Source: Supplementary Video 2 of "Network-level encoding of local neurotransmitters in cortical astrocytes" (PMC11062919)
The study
The authors use two-photon calcium imaging of astrocytes in mouse visual cortex (V1), mostly in acute brain slices, to examine astrocyte activity when GABA or glutamate signalling is mimicked.

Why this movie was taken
It belongs to the bath-application experiments, in which receptor agonists are washed over a whole slice. Here the agonist is t-ACPD (50 µM), a broad metabotropic glutamate receptor agonist; a companion movie uses the GABA-B agonist baclofen on the same astrocytes. Astrocytes express cytosolic GCaMP6f (virally delivered; brighter when calcium rises). Tetrodotoxin blocks neuronal action potentials. Left panel: raw movie. Right panel: same field with software-detected (AQuA) calcium events overlaid; each colour marks an individual event, not an intensity. The label "t-ACPD" appears at upper right when the drug enters the chamber. Each field is 810 × 810 µm, covering most or all cortical layers, with the pia (brain surface) at the top. Acquired at 1.4 Hz; playback 60 frames/s; no clock is printed, and many file frames appear duplicated, so time per frame is uncertain. Scale bar 100 µm.

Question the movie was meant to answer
How does astrocyte calcium activity across the field compare before and after the agonist enters the chamber?

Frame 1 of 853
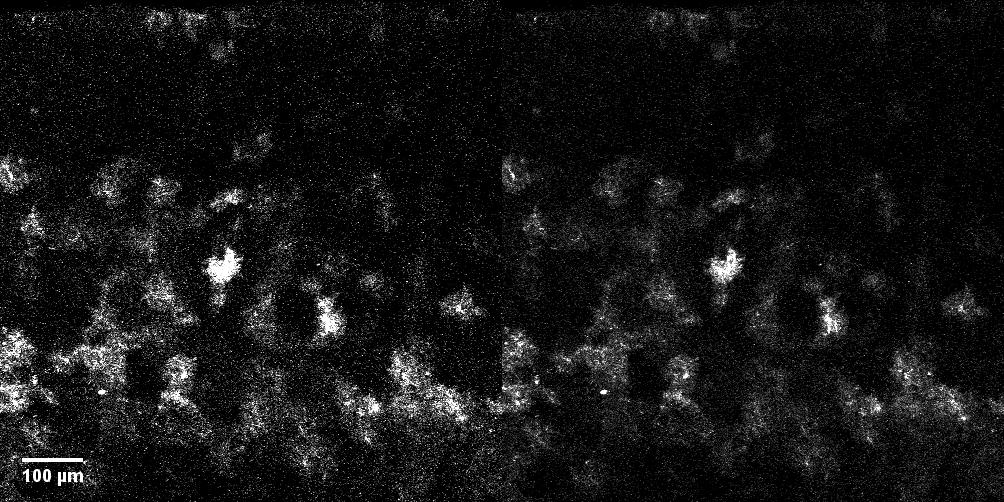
The astrocytes of this V1 slice are in their baseline state: t-ACPD is not yet marked as present, and AQuA has outlined no events in the matching panel. Each astrocyte fills its own territory with fine, bushy processes, so cytosolic GCaMP6f shows cells as fuzzy patches some 40–60 µm wide. Labelled cells crowd the middle and deep layers, with a few at the pia and few visible in the superficial cortex between, which could reflect uneven viral expression or low resting calcium as much as cell density.

Astrocytes do not fire action potentials; they signal largely through calcium released from internal stores. In other work, Gq-coupled mGluR5 drives this through IP3 and IP3R2, while Gi-coupled mGluR3, the main metabotropic glutamate receptor in adult astrocytes, can also raise calcium. t-ACPD engages both receptor groups, mimicking glutamate across the whole network at once. Tetrodotoxin blocks spike-driven transmitter release, making a direct astrocyte response more likely, though neurons also carry these receptors.

One mid-depth astrocyte far outshines its neighbours, and another nearby is moderately bright. They may be in spontaneous calcium transients, which persist without spikes, or may simply express more GCaMP6f; only a change over time can tell.

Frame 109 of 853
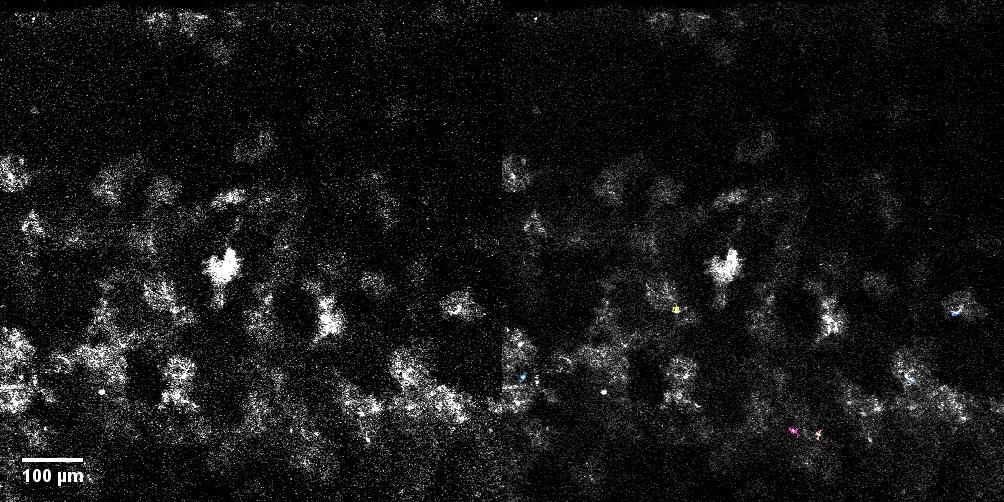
The astrocytes are showing sparse, spontaneous calcium activity before the agonist arrives, since the t-ACPD label is still absent. AQuA marks only a few sites at a time, about ten at the busiest moment near frame 97 and about six now, each covering a small part of an astrocyte's territory. They occur at all depths, including the brain surface: a site just under the pia flared near frame 59, and a pial process lit up over about 40 µm near frame 97. Events come and go independently: one site between two mid-depth astrocytes flared early and vanished, and a deep patch that lit up later has already gone dark. No calcium rise spreads through a whole cell.

Because tetrodotoxin blocks spikes, these events probably arise within the astrocytes, from local store release, calcium entry through the membrane or mitochondrial efflux. Spike-independent transmitter release could still trigger some. In other work, such microdomain events persist largely without IP3R2.

The brightest mid-depth astrocyte and its moderately bright neighbour have stayed nearly steady, apart from a brief, small rise at the brightest cell's upper edge. Brief transients therefore do not explain their signal; high GCaMP6f expression is likelier, though sustained high calcium remains possible.

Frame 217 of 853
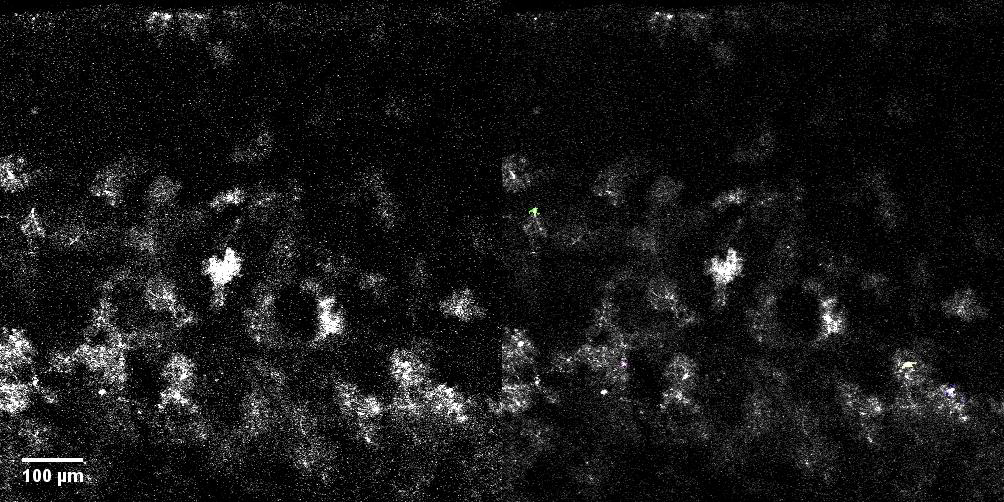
The astrocytes are still in their spontaneous baseline regime, with no t-ACPD label and only a handful of AQuA events at a time, about four now. Each event remains a small local calcium rise that fades without spreading across the network.

Activity at the brain surface continues. Three sites at or just below the pia were active together near frames 123–129, and two of them fired again separately later. One of these had also fired early in the movie, so the same small compartments are used repeatedly. Their near-coincidence could be chance or a shared local trigger.

Some deeper astrocytes are used repeatedly too. The isolated one at the far side of the mid-deep layers was active in its lower part, then brightened near its centre, then in an upper branch, before going quiet. This could be separate microdomains firing in turn, or one slow spread within the cell. A deep neighbour also flared repeatedly, possibly reflecting locally excitable calcium stores.

The brightest astrocyte's main territory stays steady, with only a brief event in a process beneath it, further favouring high GCaMP6f expression.

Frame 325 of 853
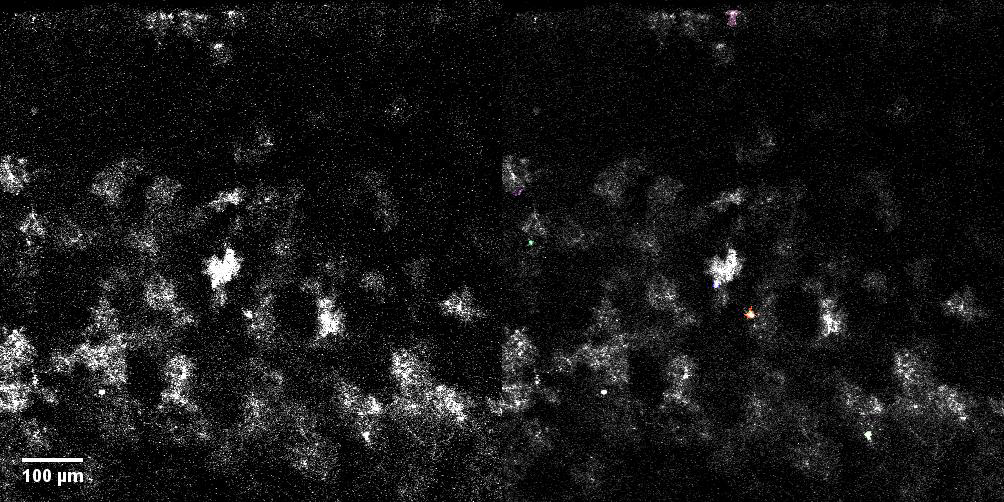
The astrocytes are still signalling spontaneously in small, isolated patches. The t-ACPD label has not appeared, so this extends the baseline. Sampled activity is uneven: AQuA marks about half a dozen scattered sites early on, then none, then a few, and about five now. With so few events, independent random firing could explain these lulls, with no need for network coordination.

One dim mid-depth astrocyte, just deeper than the brightest cell, flared first at its lower edge and now at a separate site roughly 40 µm away, with a quiet gap between. This favours distinct microdomains, probably each governed by its own local calcium release or entry. It also shows that low GCaMP6f signal does not mean an inactive cell.

Near the surface, a site just below the pia flared, dimmed and brightened again, while different sites along the pia lit up in turn. The brightest astrocyte shows only a tiny event at its margin, its bulk signal unchanged.

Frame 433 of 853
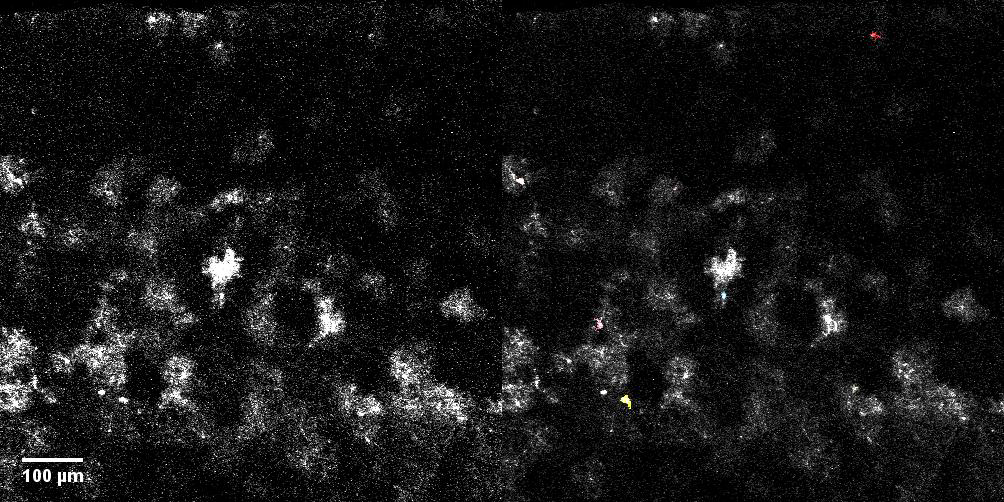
The astrocytes remain in spontaneous, local signalling halfway through the movie: the t-ACPD label is still absent, and activity rises and falls without recruiting the network. AQuA outlines about half a dozen small scattered sites for much of the interval, very few near frame 400, then about half a dozen again.

Astrocytes in the seemingly empty superficial cortex prove active. A patch reaching about 30 µm lit up for several samples a little below the pia, where resting GCaMP6f signal is very low, and a patch of similar size only about 15 µm away is active now. Both lie where a site also fired near frame 125, so one dim cell or two neighbours probably signal repeatedly there. Low resting calcium or weak expression, rather than absence of cells, therefore explains at least some of that dark zone.

The process beneath the brightest astrocyte was marked repeatedly while the main territory held steady, so it is probably a locally excitable compartment; near-saturated signal could hide modest rises in the cell body. The isolated far-side astrocyte flared again at its margin, and a deep site stayed bright across two samples before fading, so some events may last or recur longer than others.

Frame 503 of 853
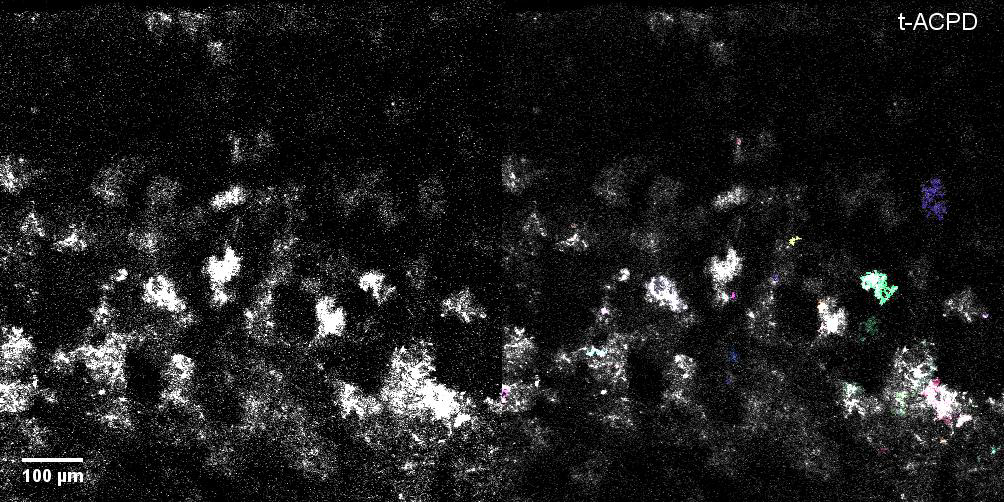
The astrocytes are beginning to respond to t-ACPD, shifting from small local events towards calcium rises that fill much of a cell's territory. The response lags the drug label: activity stayed sparse at first and AQuA marked nothing for a moment, probably while agonist built up in the chamber and diffused into the slice.

A previously dim mid-depth astrocyte then brightened across about 50 µm, as deep astrocytes on the same side began to rise. Now that deep cluster is much brighter, and separated mid-depth astrocytes have joined. This scattered recruitment fits direct activation of each cell's metabotropic receptors, with receptor level, store filling or drug access setting its latency, better than one wave passing between neighbours; coupling could still contribute.

The moderately bright astrocyte also brightened, so its steady baseline was not at the sensor's ceiling. Astrocytes near the pia show no clear response yet. Store release is the likely source, but the movie cannot separate mGluR3 from mGluR5.

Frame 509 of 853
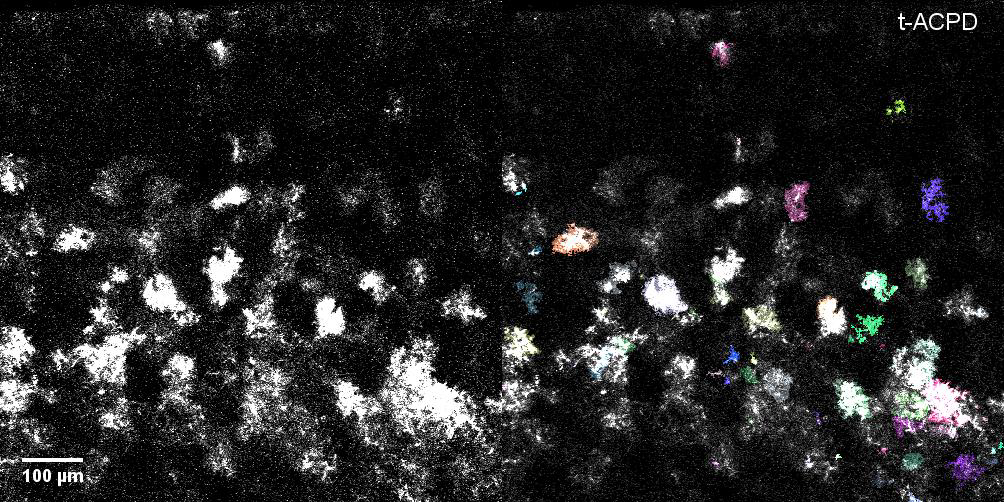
The t-ACPD response is now recruiting astrocytes across most of the cortical depth, with AQuA events rising from about twenty-five to about fifty, many of them cell-sized. A mid-depth astrocyte on the side opposite the first responders began with a partial rise that grew to fill about 70 µm of territory. This suggests that local release within the cell escalates, probably through IP3 receptors that calcium itself sensitises.

The brightest astrocyte also responds: its lower process is strongly raised and its main territory has begun to climb, so its steady baseline was not a fixed ceiling.

Recruitment has also reached the superficial cortex: a small site lit up in the dark zone, and then an astrocyte just below the pia brightened. The missing surface response noted earlier was therefore a delay, at least for that cell.

Distant cells joined within the same few samples, still favouring direct receptor activation. In the deep cluster, neighbouring territories rose one after another, so coupling or released transmitter could contribute there. The isolated far-side astrocyte has begun only a weak rise, about a quarter of what it later reaches would be a minor change, and most cells along the pia remain unchanged despite sharing the bath.

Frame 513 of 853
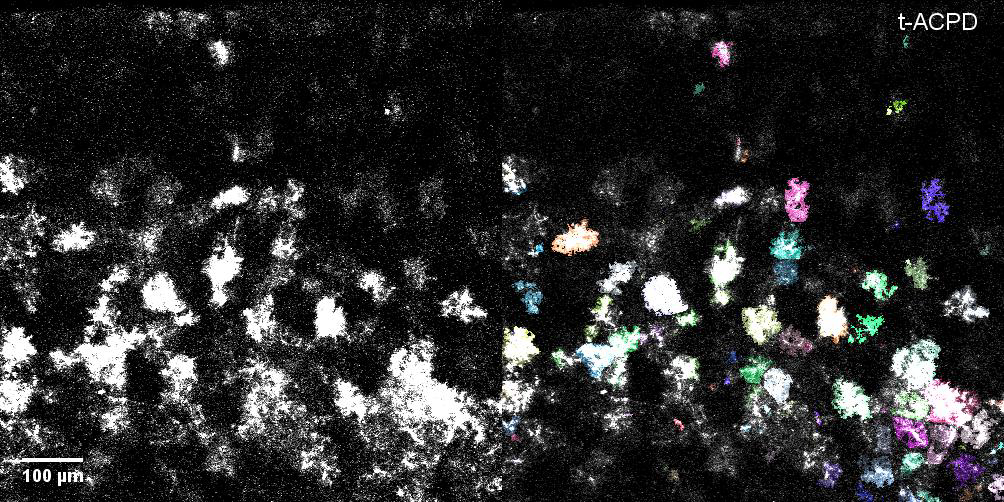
The astrocyte network is still being recruited, and cells that responded earlier stay elevated, so calcium rises are piling up rather than passing through as a brief wave. AQuA events climb from about fifty to about ninety, with many of the new ones in the deepest layers. The persistence fits agonist that remains in the bath and keeps driving the receptors, probably with store release sustained or refreshed by calcium entry.

Local rises again grow into cell-sized ones: a deep mid-field astrocyte goes from a small patch to about 40 µm, while a tiny site beside it fades. Escalation is therefore not inevitable, perhaps because some microdomains never reach the threshold for regenerative release.

Two abutting mid-depth territories light up almost together, the one nearer the pia more strongly, which fits shared drug exposure with different sensitivity, though coupling remains possible. The isolated far-side astrocyte's weak rise now steepens, so it is a slow responder rather than a silent one. Near the pia, only small new sites appear, and most cells there remain dim.

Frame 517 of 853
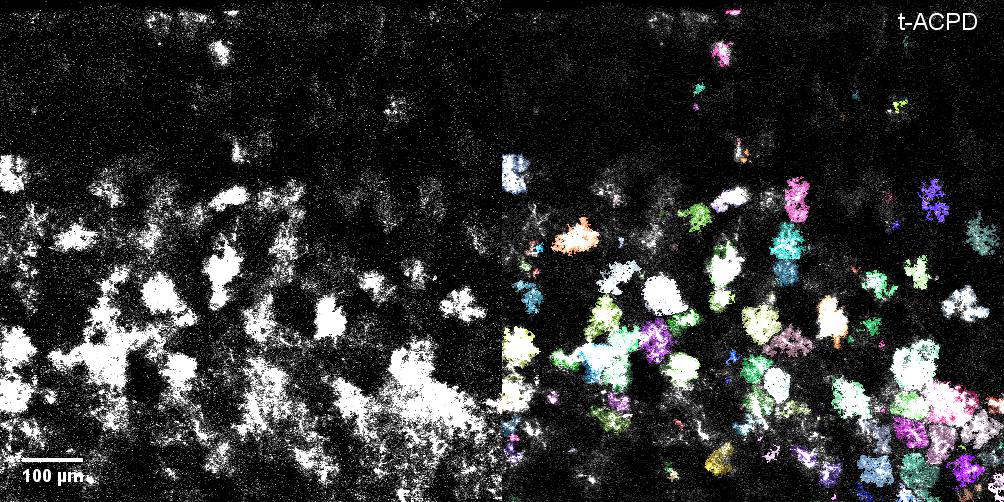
The t-ACPD response is filling in: late-responding astrocytes between active ones now join, while most earlier responders stay elevated. AQuA events edge up from about ninety to about a hundred, and the cell-sized ones among them from about thirty to forty. One astrocyte wedged between the mid-deep cluster and a strongly active neighbour goes from a few specks to a territory about 50 by 70 µm within one or two samples, then holds. Another, beside a bright mid-depth cell, expands more gradually from a small patch. The different speeds probably reflect how readily each cell's stores support regenerative release. Having active neighbours could have helped through coupling, but isolated astrocytes light up in the same period, so shared agonist still suffices as an explanation.

Not every rise is maintained: a mid-depth patch on the far side shrinks while the cell above it stays active, perhaps through local store depletion or calcium clearance.

A flat site about 25 µm long lights up at the pia itself, possibly in a glia limitans process. The superficial response remains mostly confined to small sites, unlike the cell-wide rises deeper down.

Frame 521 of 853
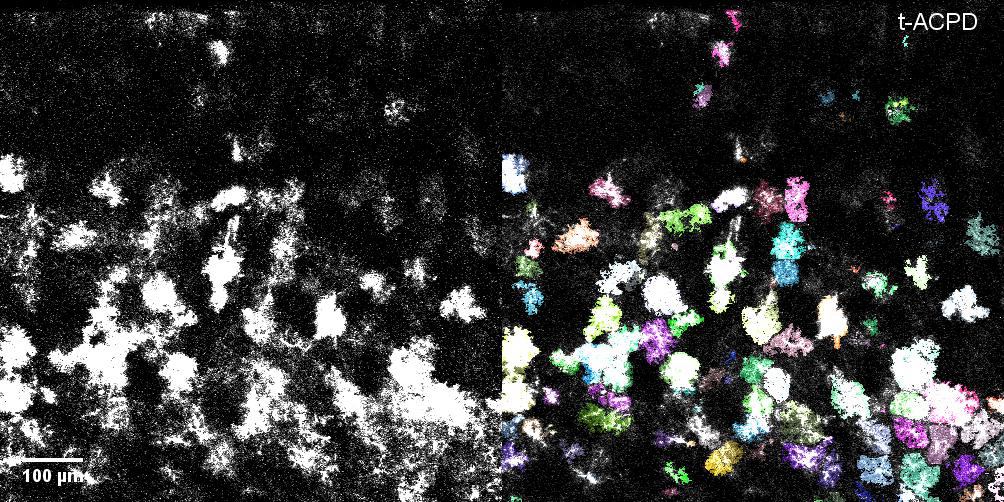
The t-ACPD response now grows mainly within individual astrocytes, as local calcium rises expand into cell-sized ones and earlier responders stay elevated. In the deepest layers, two small patches each spread to about 65–80 µm. Smaller specks nearby vanish, so escalation still fails at some sites.

In one mid-depth astrocyte, an active half is joined by an adjoining patch that brightens within a sample or two, giving a domain about 80 µm wide. This could be release spreading through one cell or a neighbour igniting beside it. The brightest astrocyte, whose main territory has kept climbing, now also brightens abruptly along a forked process reaching about 55 µm towards the pia. Its rise thus extends into a main branch, possibly one ending on a vessel, because the tip meets a dark curved gap.

The superficial cortex is also escalating: two specks merge into a patch about 40 µm long, and another site expands to about 45 µm. Its confinement to small sites was therefore partly delay, although its signal remains weak, through smaller rises or low GCaMP6f expression.

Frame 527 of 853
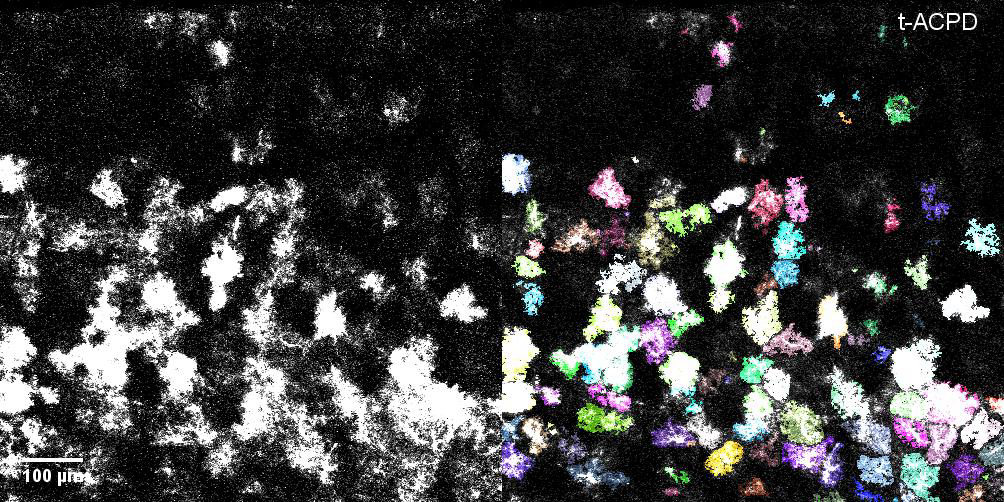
The t-ACPD response is approaching a plateau in the bright mid and deep astrocytes, which hold their calcium elevation while slower or weaker cells keep joining. In the deepest layers, one astrocyte goes from specks to a patch about 65 µm wide within a sample or so and then holds it. A mid-depth territory widens more gradually, and a small site below a stacked pair spreads to about 35 µm.

Decline now runs alongside recruitment. A mid-depth astrocyte dims and breaks up just as a weak patch appears beside it, which could be calcium shifting within one cell or a neighbour starting up. A far-side cell also fragments, and the pia-directed process noted earlier fades while its parent cell stays bright. Calcium in that branch is therefore probably cleared or depleted separately from the cell body, although the brightest somata may be too near the display ceiling to show decline.

Superficial sites mostly persist without becoming cell-wide.

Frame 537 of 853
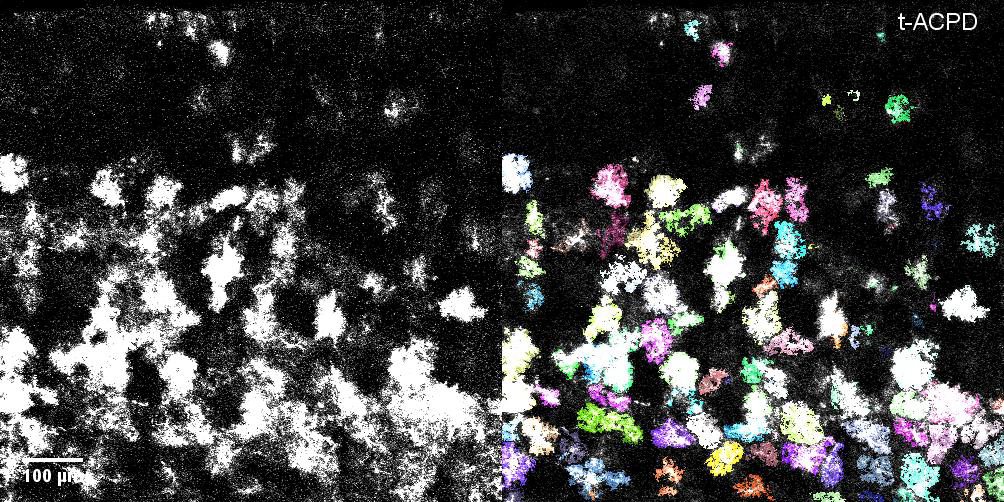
Most mid and deep astrocytes are now holding a plateau, while a few still intensify or join late. One mid-depth astrocyte at the edge of the dim superficial zone goes from a weak, patchy rise to a bright territory about 60 µm wide within a few samples. The territory beneath it strengthens more slowly. This order could reflect coupling or spread within one cell, but different sensitivity to the shared agonist also fits. On the far side, one patch fades as two adjoining ones strengthen, so activity can move between local domains under constant drug.

Other sites decline: a mid-deep territory dims and becomes patchy while its neighbours hold, probably through local store depletion or calcium clearance. Near the surface, tiny sites vanish and new ones appear nearby, alongside persistent patches, suggesting repeated local release that seldom becomes cell-wide.

The brightest astrocyte's pia-directed process returns to full strength near frame 531 and then falls by almost half by 537, while its cell body stays high. Together with the earlier dip, this looks like an oscillation confined to the branch, probably cycles of store release and reuptake, though a nearly saturated cell body could hide the same cycles.

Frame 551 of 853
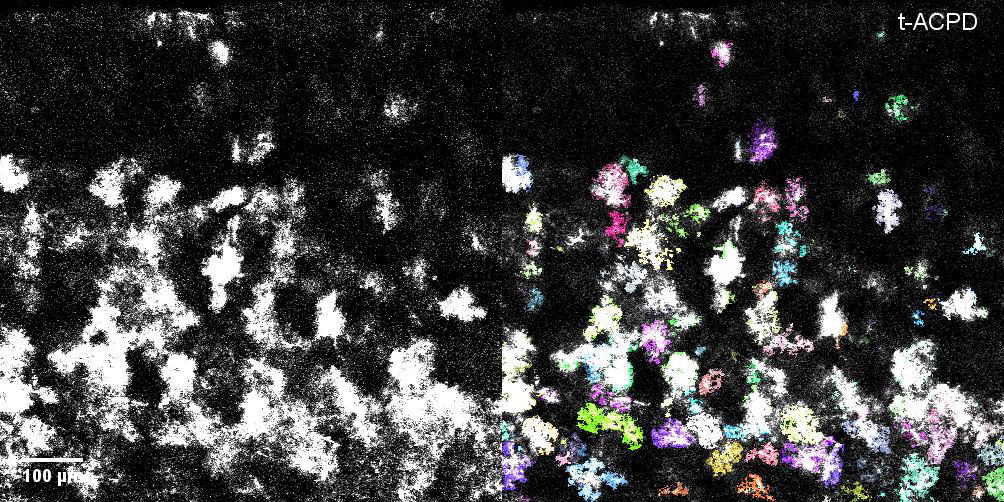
The t-ACPD response is a plateau with local turnover: most bright mid and deep astrocytes stay elevated, while the remaining recruitment is mainly at the edge of the dim superficial zone. There, a faintly active territory beside a thin bright process strengthens over several samples into a patch about 40 by 60 µm. Another patch, roughly 45 µm wide, ignites next to the recently recruited edge astrocyte, and the territory beneath that cell finally brightens. These neighbours rising in sequence could reflect coupling or spread through one cell's processes, but late, independent responses to the shared agonist remain possible.

The brightest astrocyte's pia-directed process keeps cycling, peaking near 543, dropping by half at 549 and recovering at 551, about every ten frames. Cultured cortical astrocytes stimulated through mGluR5 likewise show either a peak and plateau or repeated oscillations [PMC10886878]; here both patterns occur under one bath.

Other mid-depth territories weaken from within. A stacked pair becomes patchy, and a far-side astrocyte contracts to a small core. Local store depletion, receptor desensitisation or faster clearance could explain this.

Along the pia, astrocyte processes brighten, suggesting that the glia limitans is joining more strongly. A site deeper in the superficial cortex shrinks, so that zone remains mixed.

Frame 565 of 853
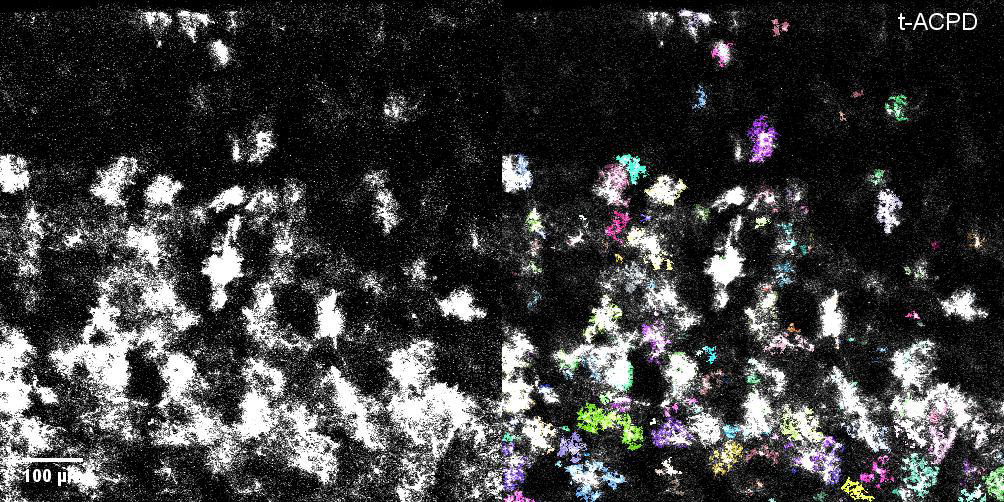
The t-ACPD response is starting to wane in many mid-depth astrocytes, while the brightest cell and much of the deep layer stay elevated. Decline is gradual and comes from within: the stacked pair beside the brightest astrocyte and two territories above it break into scattered remnants, and several mid-deep patches thin or shrink. The moderately bright astrocyte is already dimming steadily from its peak, although its shape looks unchanged. So many separate cells weakening together, with the drug label still on, suggests receptor desensitisation or partial store depletion, with pumps now outpacing release.

Recruitment has not stopped. In the deepest layers, one patch fades as two or three others light up and grow, and a small mid-deep site ignites and persists. A tiny superficial site shrinks, then is marked again at almost the same spot, as expected if its stores had refilled.

The brightest astrocyte's pia-directed process cycles once more, but its dips grow shallower and it settles towards a steady high level. Pial processes brighten further, some in brief pulses, and another small pial site joins, so the surface is running behind the mid-depth cells.

